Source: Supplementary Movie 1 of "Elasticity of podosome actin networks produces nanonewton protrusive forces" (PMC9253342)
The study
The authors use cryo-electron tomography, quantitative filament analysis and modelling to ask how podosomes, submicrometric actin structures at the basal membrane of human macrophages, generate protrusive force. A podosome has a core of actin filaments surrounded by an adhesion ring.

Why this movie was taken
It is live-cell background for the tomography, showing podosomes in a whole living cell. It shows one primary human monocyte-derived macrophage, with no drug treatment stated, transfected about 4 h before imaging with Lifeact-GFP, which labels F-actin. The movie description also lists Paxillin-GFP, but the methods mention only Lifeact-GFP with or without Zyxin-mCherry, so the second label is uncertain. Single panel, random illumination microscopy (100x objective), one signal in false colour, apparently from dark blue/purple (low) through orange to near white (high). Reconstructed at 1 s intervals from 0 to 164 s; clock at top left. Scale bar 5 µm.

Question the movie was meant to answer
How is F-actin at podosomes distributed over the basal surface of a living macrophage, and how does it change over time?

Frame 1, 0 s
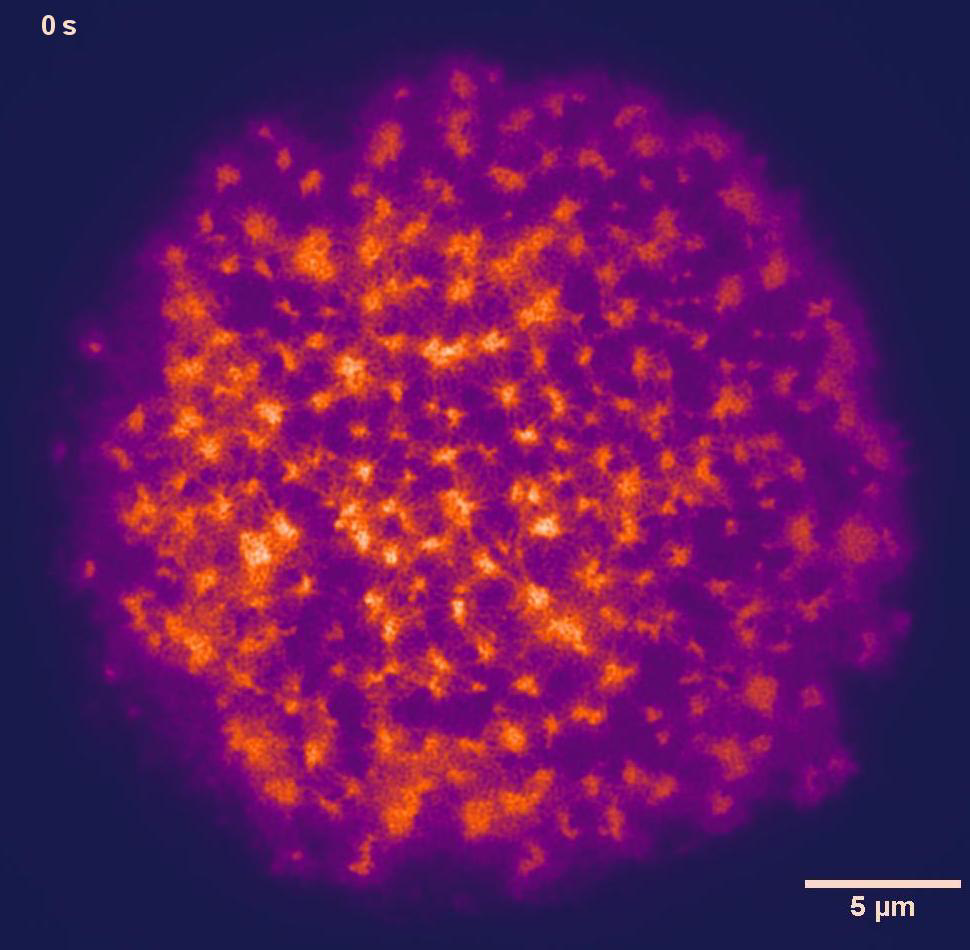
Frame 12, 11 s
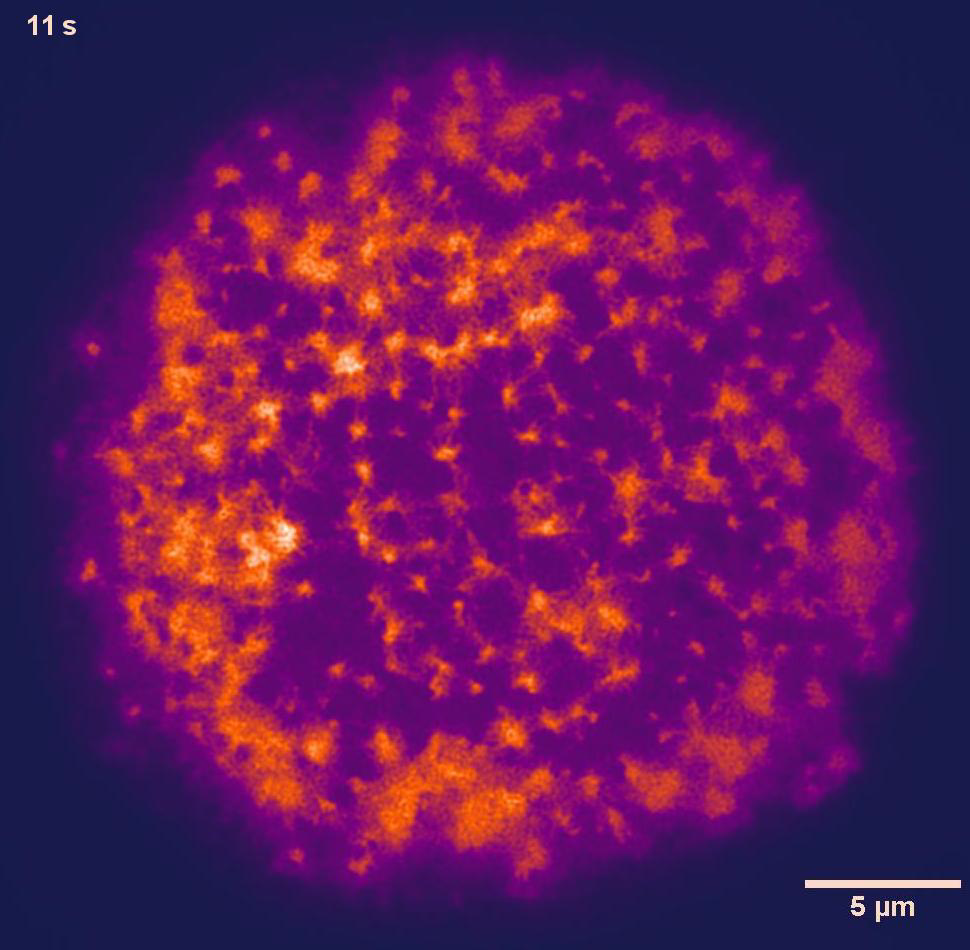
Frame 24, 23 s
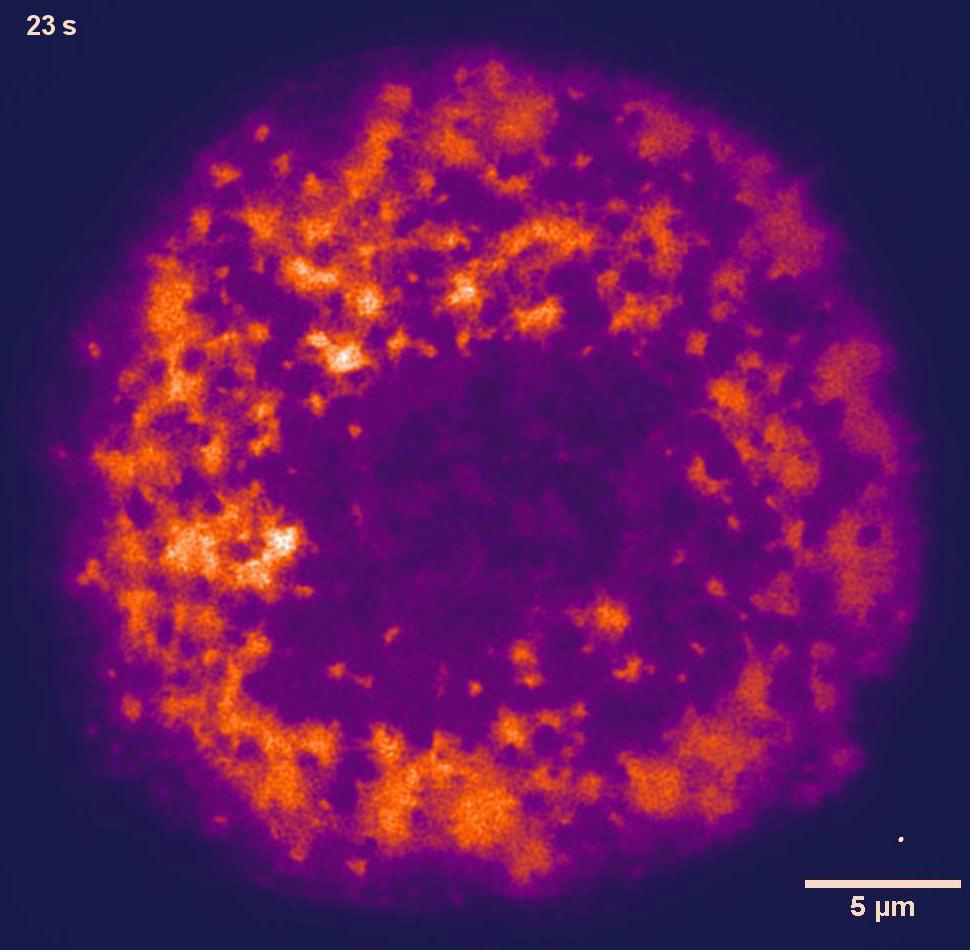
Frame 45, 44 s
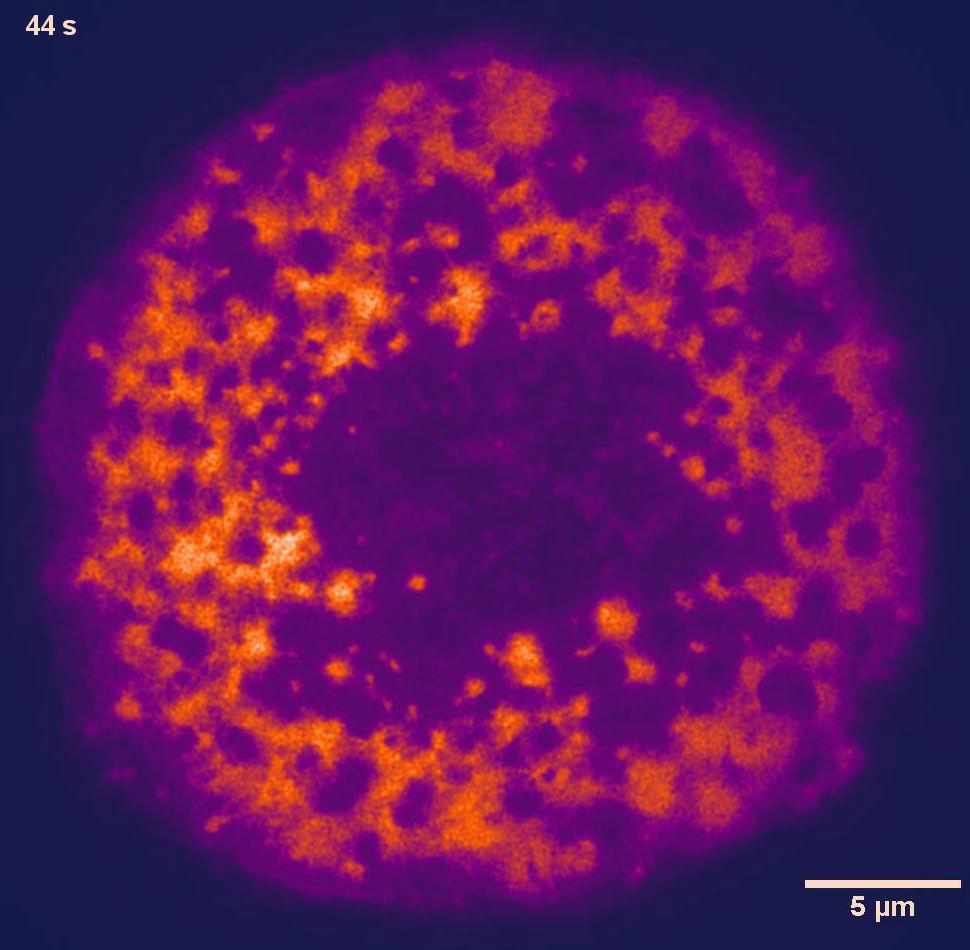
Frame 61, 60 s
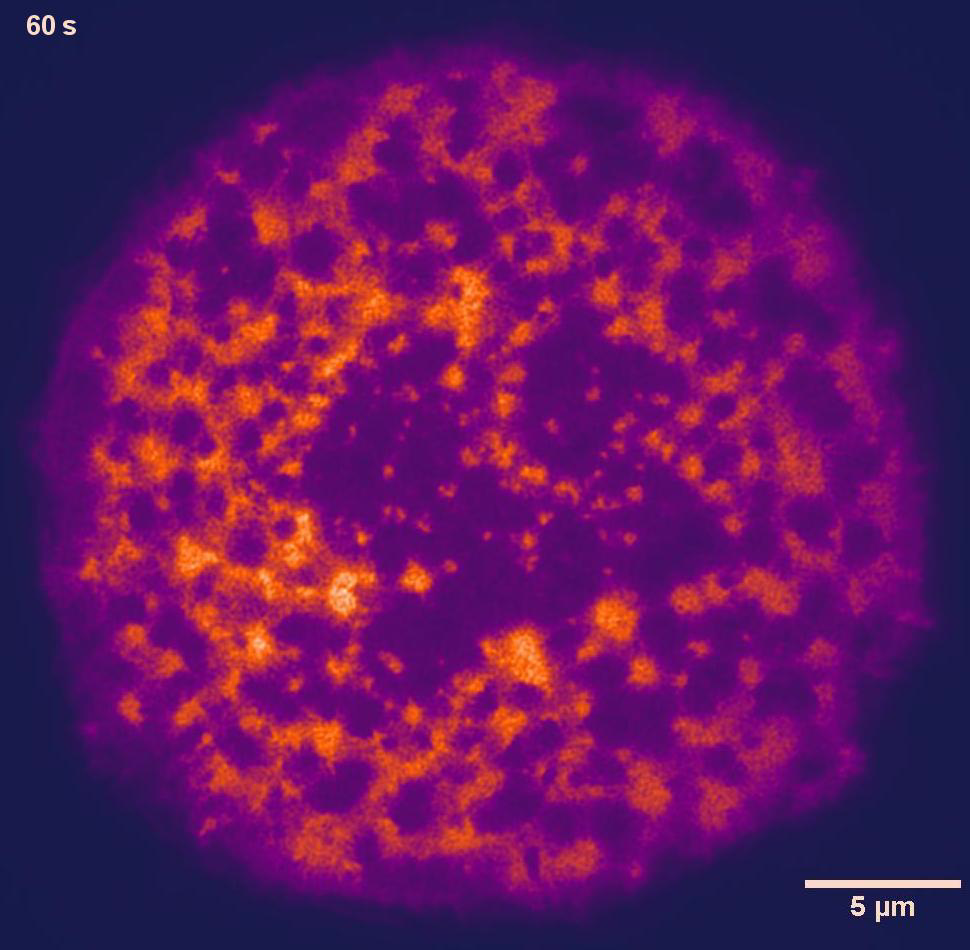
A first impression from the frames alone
The peripheral actin pattern passes from spots to a confluent sheet, to holes, and back to separate patches. Seen: at 0 s the band is largely foci on an actin-poor ground. By 18-28 s many foci have merged into confluent patches. By 32-46 s the contrast is inverted, with rounded actin-poor holes in a continuous net. After about 60 s the net breaks into separate patches again. The notes treat the holes alone, but the whole sequence resembles the spots-to-holes transitions that activator-depletion patterning systems make when overall activator or resource level rises and falls. Inference: actin or nucleator supply displaced from the centre may push the same local circuit through different pattern regimes, so podosome spots and the holed net would be two states of one system. Vesicles or raised membrane could make holes independently.

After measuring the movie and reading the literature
Actin holes often open where bright spots were
In one macrophage, during one brief loss of the bright actin dots in the middle of its underside, actin near the edge spread into a net with holes, and about half of those holes opened where actin had been bright some 40 seconds earlier.

This rests on one cell and one event, with no membrane, regulator or drug test, so the cause is open.

Podosomes are usually pictured as separate actin dots. In this macrophage the basal actin pattern is rebuilt in about a minute. The central foci vanish by about 25-35 s and return by about 75-95 s, while Lifeact signal in the surrounding band rises by 19% and then falls below its start. Meanwhile the band changes from foci to patches, then to a net with rounded holes, then to patches again.

The first reader's sequence is real but overstated. At one threshold the lower-left band goes from 9 isolated bright pieces and 4 dark ones to 1 and 10, and later to 23 and 0. Some of this follows from brightness, but rescaling the first frame to the peak mean did not reproduce the net. Without a threshold, peaks and troughs go from 38/11 to 23/23 to 32/17. The texture reaches balance, not inversion, and only the bright side reaches zero asymmetry; with locally scaled thresholds the change is smaller. Spacing changes by about 10%. Drift and focus do not explain it.

The proposal that supply level pushes one circuit between spots and holes is partly supported. Asymmetry follows local mean within windows (r = -0.88) with little hysteresis. But at equal mean the rising band has more spots and fewer holes than the falling band (63/14 against 40/27 on the right and upper side).

Holes did not open at random places. At 42 s, 18 of 36 holes sat where actin had been bright at 0 s (22% expected by area), and the mean exceeded all 1000 locally shifted controls, on both sides of the cell. Of 84 first foci, 58 sites were darker than the band median by 60 s, significantly only on the lower left. Limits: 10 of 36 holes began on dim ground; foci at 12 s show no effect and later foci stay bright. The effect belongs to the first turnover, not to a general rule. A wave with delayed inhibition fits but was not tested; vesicles arising at foci would look similar.

In Supplementary Movie 2 podosomes stay discrete and almost no hole forms on a former focus (1 of 262). No figure of the source paper shows live imaging. The nearest precedent is oscillating macrophage actin rings with a cleared interior (PMC12111861); the spot-to-net change with holes at former foci is what remains new. Next: more cells with clearing, membrane dye, fluid-phase dextran, raw intensities.

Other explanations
1. One local circuit moved through spot/hole regimes by resource level alone (first reader), about 20%. For: asymmetry tracks local mean within windows (r = -0.88), little same-mean hysteresis in that index, spacing changes only about 10%, centre loss coincides with band gain. Against: peak/trough counts differ at equal mean on rise and fall; RU peaks (81) below LL's starting mean (85) yet has more than twice as many minima; across-window relation goes from -0.82 to about +0.2. Asymmetry and mean are also coupled in any two-level texture. Untested: monomer or nucleator level.
2. Vesicles, macropinosomes or raised membrane push actin aside, about 20%, not excluded. For: round, sharp holes that grow and stay put (median connected dark area 0.25 to 2.15 µm² from 16 to 48 s, including merging); 10 of 36 were not on bright actin. Against: half start on bright actin, though foci could recruit vesicles.
3. Threshold, display, focus or bleach correction as the whole explanation, about 10%. For: the fixed-threshold flip partly follows mean level; the flat whole-cell mean may reflect undescribed normalisation, which would inflate the band's rise. Against: threshold-free change, rescaling null, stable sharpness, no drift.

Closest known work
Nearest: PMC12111861 (opened; review) reports that Masters et al. saw F-actin rings about 10 µm wide in RAW macrophages in frustrated phagocytosis, oscillating with a 166 s period, with cortical actin lost inside. Same: macrophage ventral actin wave with a cleared interior on this time scale. Left as new: spot-to-net change in the surrounding band and holes at former foci, in one cell. Differs: IgG surface. The original was not found or read.
PMC10202956 (passages): podosome diffusion waves; G-actin released by retracting central podosomes feeds outward neighbours. Same: centre-to-periphery redistribution. Differs: discrete oscillating podosomes; no net or holes in passages read.
PMC5062568 (passages): dendritic-cell podosome-cluster actin waves; no topology change seen.
PMC3206032 (passages): ventral adhesive F-actin waves, spots and wavefronts in U2OS, distinct from podosomes.
PMC9206115 (passages): one cortical circuit gives pulses to labyrinth-like waves as RGA-3/4 varies; Rho, oocyte.
PMC7929972 (passages): GTPase models with conserved total and F-actin feedback; theory.
PMC5316839 (passages): HeLa vortex-star-aster transitions.
PMC7140849 (passages): curvature-driven waves and podosome model.

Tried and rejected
Drift, focus loss, saturation and frozen frames as cause: rejected. Fixed threshold alone: rejected as sole cause. True contrast inversion of the whole band: rejected. Topology set by local mean alone: not supported by matched-mean counts, though the asymmetry index shows almost no hysteresis. Restoration of the original spots: rejected. My earlier reading that site inversion is a general negative memory: narrowed, because it fails for foci at 12 s and later and for holes at 54 s, and is absent in Movie 2. My first drift script failed and was rerun. Grain correlates 0.77 between consecutive frames: fixed pattern or overlapping reconstruction possible, so second-scale timing should not be over-read. Colour-to-intensity conversion is monotone; linearity unknown.

